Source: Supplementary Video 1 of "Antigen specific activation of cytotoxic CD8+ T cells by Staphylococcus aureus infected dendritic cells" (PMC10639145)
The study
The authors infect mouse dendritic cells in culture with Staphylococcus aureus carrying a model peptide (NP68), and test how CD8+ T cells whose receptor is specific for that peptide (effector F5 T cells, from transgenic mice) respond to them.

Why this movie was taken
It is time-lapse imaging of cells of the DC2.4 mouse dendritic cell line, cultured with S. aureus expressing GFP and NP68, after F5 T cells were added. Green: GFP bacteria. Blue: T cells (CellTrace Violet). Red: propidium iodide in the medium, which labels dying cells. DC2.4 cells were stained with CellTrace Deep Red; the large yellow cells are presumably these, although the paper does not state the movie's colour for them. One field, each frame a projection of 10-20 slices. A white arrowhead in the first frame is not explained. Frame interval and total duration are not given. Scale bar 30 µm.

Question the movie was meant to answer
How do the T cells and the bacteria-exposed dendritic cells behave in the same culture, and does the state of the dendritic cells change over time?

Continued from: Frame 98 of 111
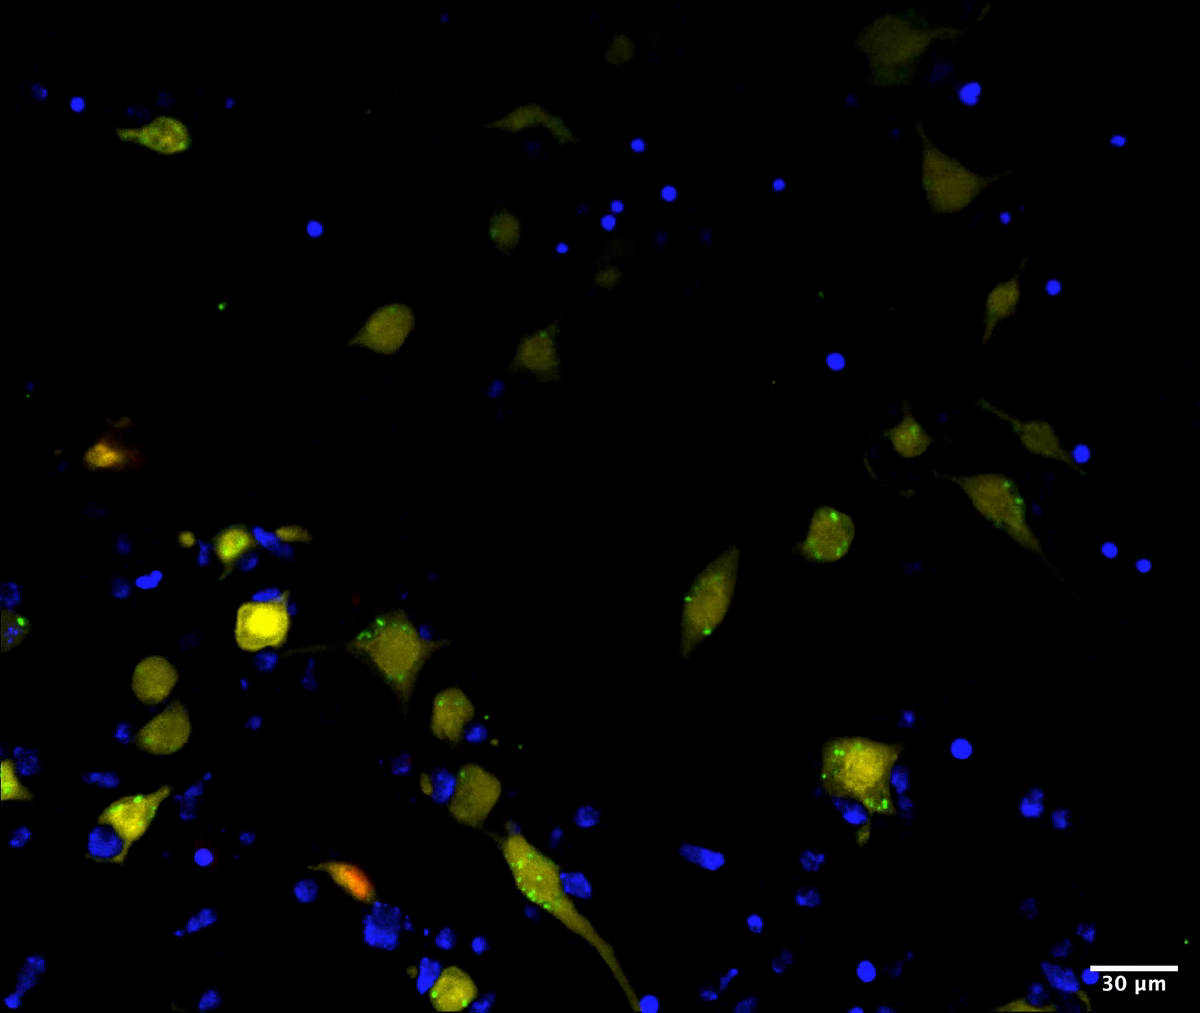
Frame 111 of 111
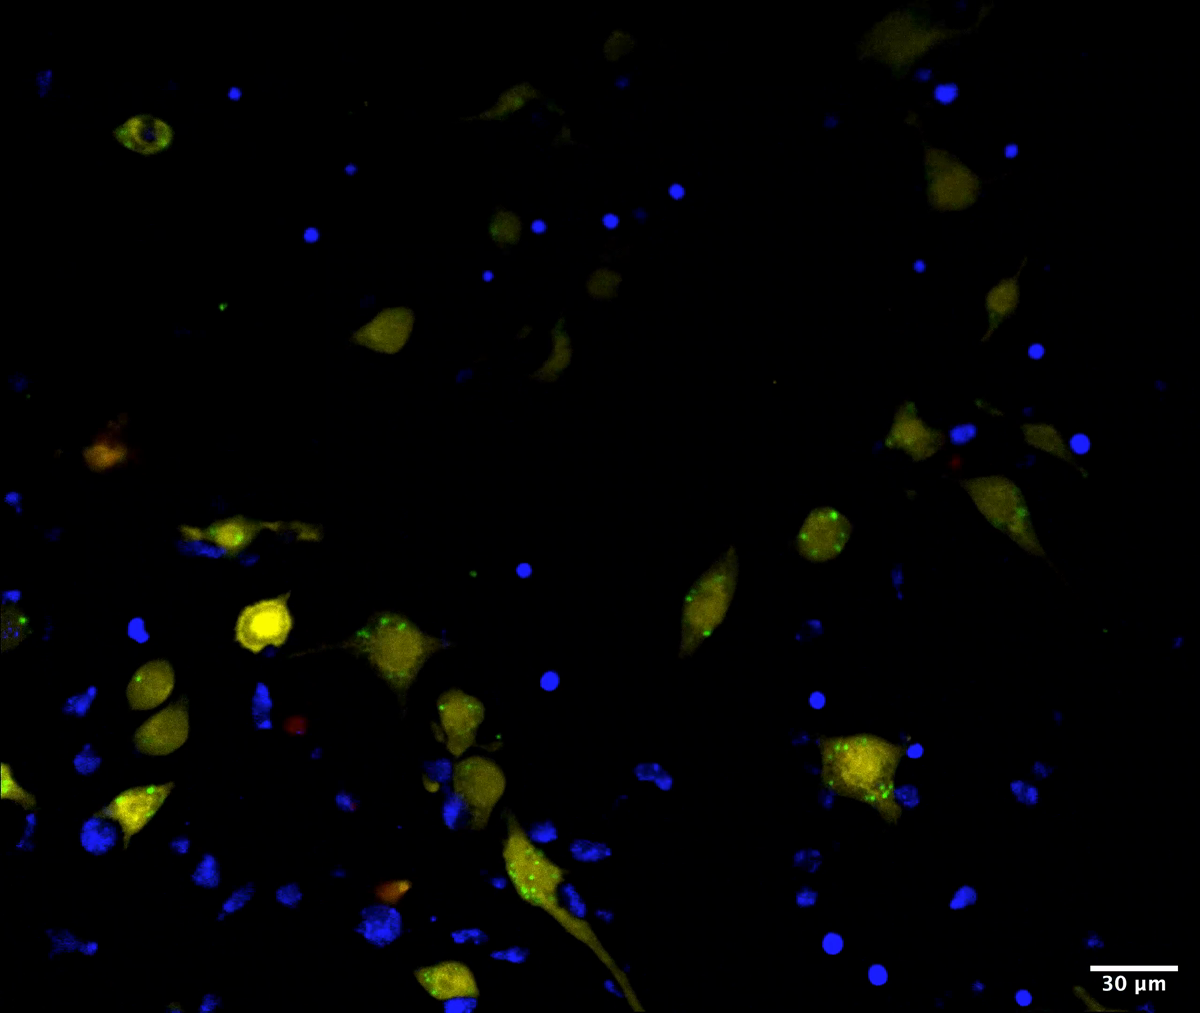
Most dendritic cells end the movie intact, still withstanding or reversing the deformation that accompanies T-cell visits. The two-ended cell joins its left process by frame 100 and its right by about 105. The right link gaps at 109 and shows again by 111, so my suggestion of early apoptosis there now looks wrong. The far-left target uncurls while keeping its T cell, and the bacteria-rich angular cell broadens again. The rounded bright cell sheds most of its T cells. At the upper left, a dendritic cell hollows around faint T-cell signal, by indentation, engulfment or overlap.

Death continues on a small scale. A round propidium-positive body without dendritic-cell tracer appears by frame 100 and drifts past an elongated T cell; in some frames a speck of T-cell label lies within it, which weakly favours a dead T cell over debris. Smaller ones appear near the upper spindle from about frame 104. The arrowed cell's propidium-positive corpse beside the T-cell clump fades, then returns smaller, through breakup or a depth change. The notched cell's motionless remnant gains a larger share of dye in the last frames.

Dendritic-cell state clearly changes over time, but these frames do not show whether T cells or bacteria caused the few deaths.

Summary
Dendritic cells holding Staphylococcus aureus can cross-present bacterial peptide on MHC class I, allowing F5 T cells to recognise them and kill with perforin and granzymes. This is known from other work; receptor signalling and granule release are not visible here. From frame 1, T cells crawled, touched dendritic cells, left and returned, and a few stayed for many frames. Most dendritic cells excluded propidium iodide and kept reshaping. Some lost links or hollowed around T-cell signal, then recovered: the star-shaped cell was a ring by frame 21 and filled in by frame 111. The arrowed cell kept a T cell on its flank to frame 17, lost about a quarter of its area between frames 14 and 20, and was small and propidium-positive by frame 21. It then stayed near one place as a corpse whose dye share kept rising, moving in and out of the imaged depth; it is the dye-positive body beside the T-cell clump. The notched cell compacted by frame 21, lost tracer by about 34, took up dye from frame 44 and ended as a motionless dye-positive remnant. The suspect cell dwindled under T cells to frame 66, but a dye-free, bacteria-bearing body was there from frame 67 and regained about its frame-50 size, so it probably survived.

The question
Partly. The movie clearly shows T cells repeatedly visiting bacteria-bearing dendritic cells, with both brief and lasting contacts (frames 4–14, 24–43, 84–111). It also shows dendritic-cell state changing: the arrowed cell goes from intact to dye-positive between frames 1 and 21, and the notched cell from lobed (14) to hooked (35) to a dye-positive remnant (44–111). Most others survive, including the far-left and three-cornered cells despite repeated visits. In tumour targets, single cytotoxic T-cell hits are often sublethal and repaired, and death needs several close together [PMC8410835]; that could explain survival here, but so could weak recognition. S. aureus toxin can itself kill human dendritic cells [PMC6315100], and the movie does not show which killed the few that died. It has no T-cell-free or peptide-free control, the arrowed cell was warm-toned from the start, and probable time gaps after frames 20 and 66 prevent rate estimates.

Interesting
Dendritic cells form rings around T-cell signal, and at least one recovers (frames 21–111); another appears at the upper left by frame 111. This could be deep indentation or temporary engulfment. I am confident of the shape, not of enclosure. Three-dimensional imaging with a membrane dye and a pH-sensitive T-cell label would test it.

GFP puncta persist in surviving dendritic cells to frame 111, and stand out more in the lower spindle than at frame 1. Across the field, however, distinctly GFP-bright area does not grow, falling by nearly a fifth from the first ten frames to the last six. Bacteria may survive inside, but overgrowth is not seen, and fading tracer makes puncta easier to see; my confidence is moderate. Plating lysed cells for live bacteria, or a bacterial division reporter, would distinguish survival from undegraded GFP.

T cells away from dendritic cells become rounder: small, smooth, round outlines make up about a quarter of them before frame 21, over a third after it, and nearly half in frames 96–111. The first step falls at the gap after frame 20. They may have stopped crawling, or be stressed or dying. At least one small body carried both T-cell label and propidium iodide in frames 2–20, so some T cells were already dying. Confidence is moderate for the shape and low for the cause. Tracking with an annexin V or caspase reporter, using toxin-deficient bacteria and cultures without NP68, would test this.

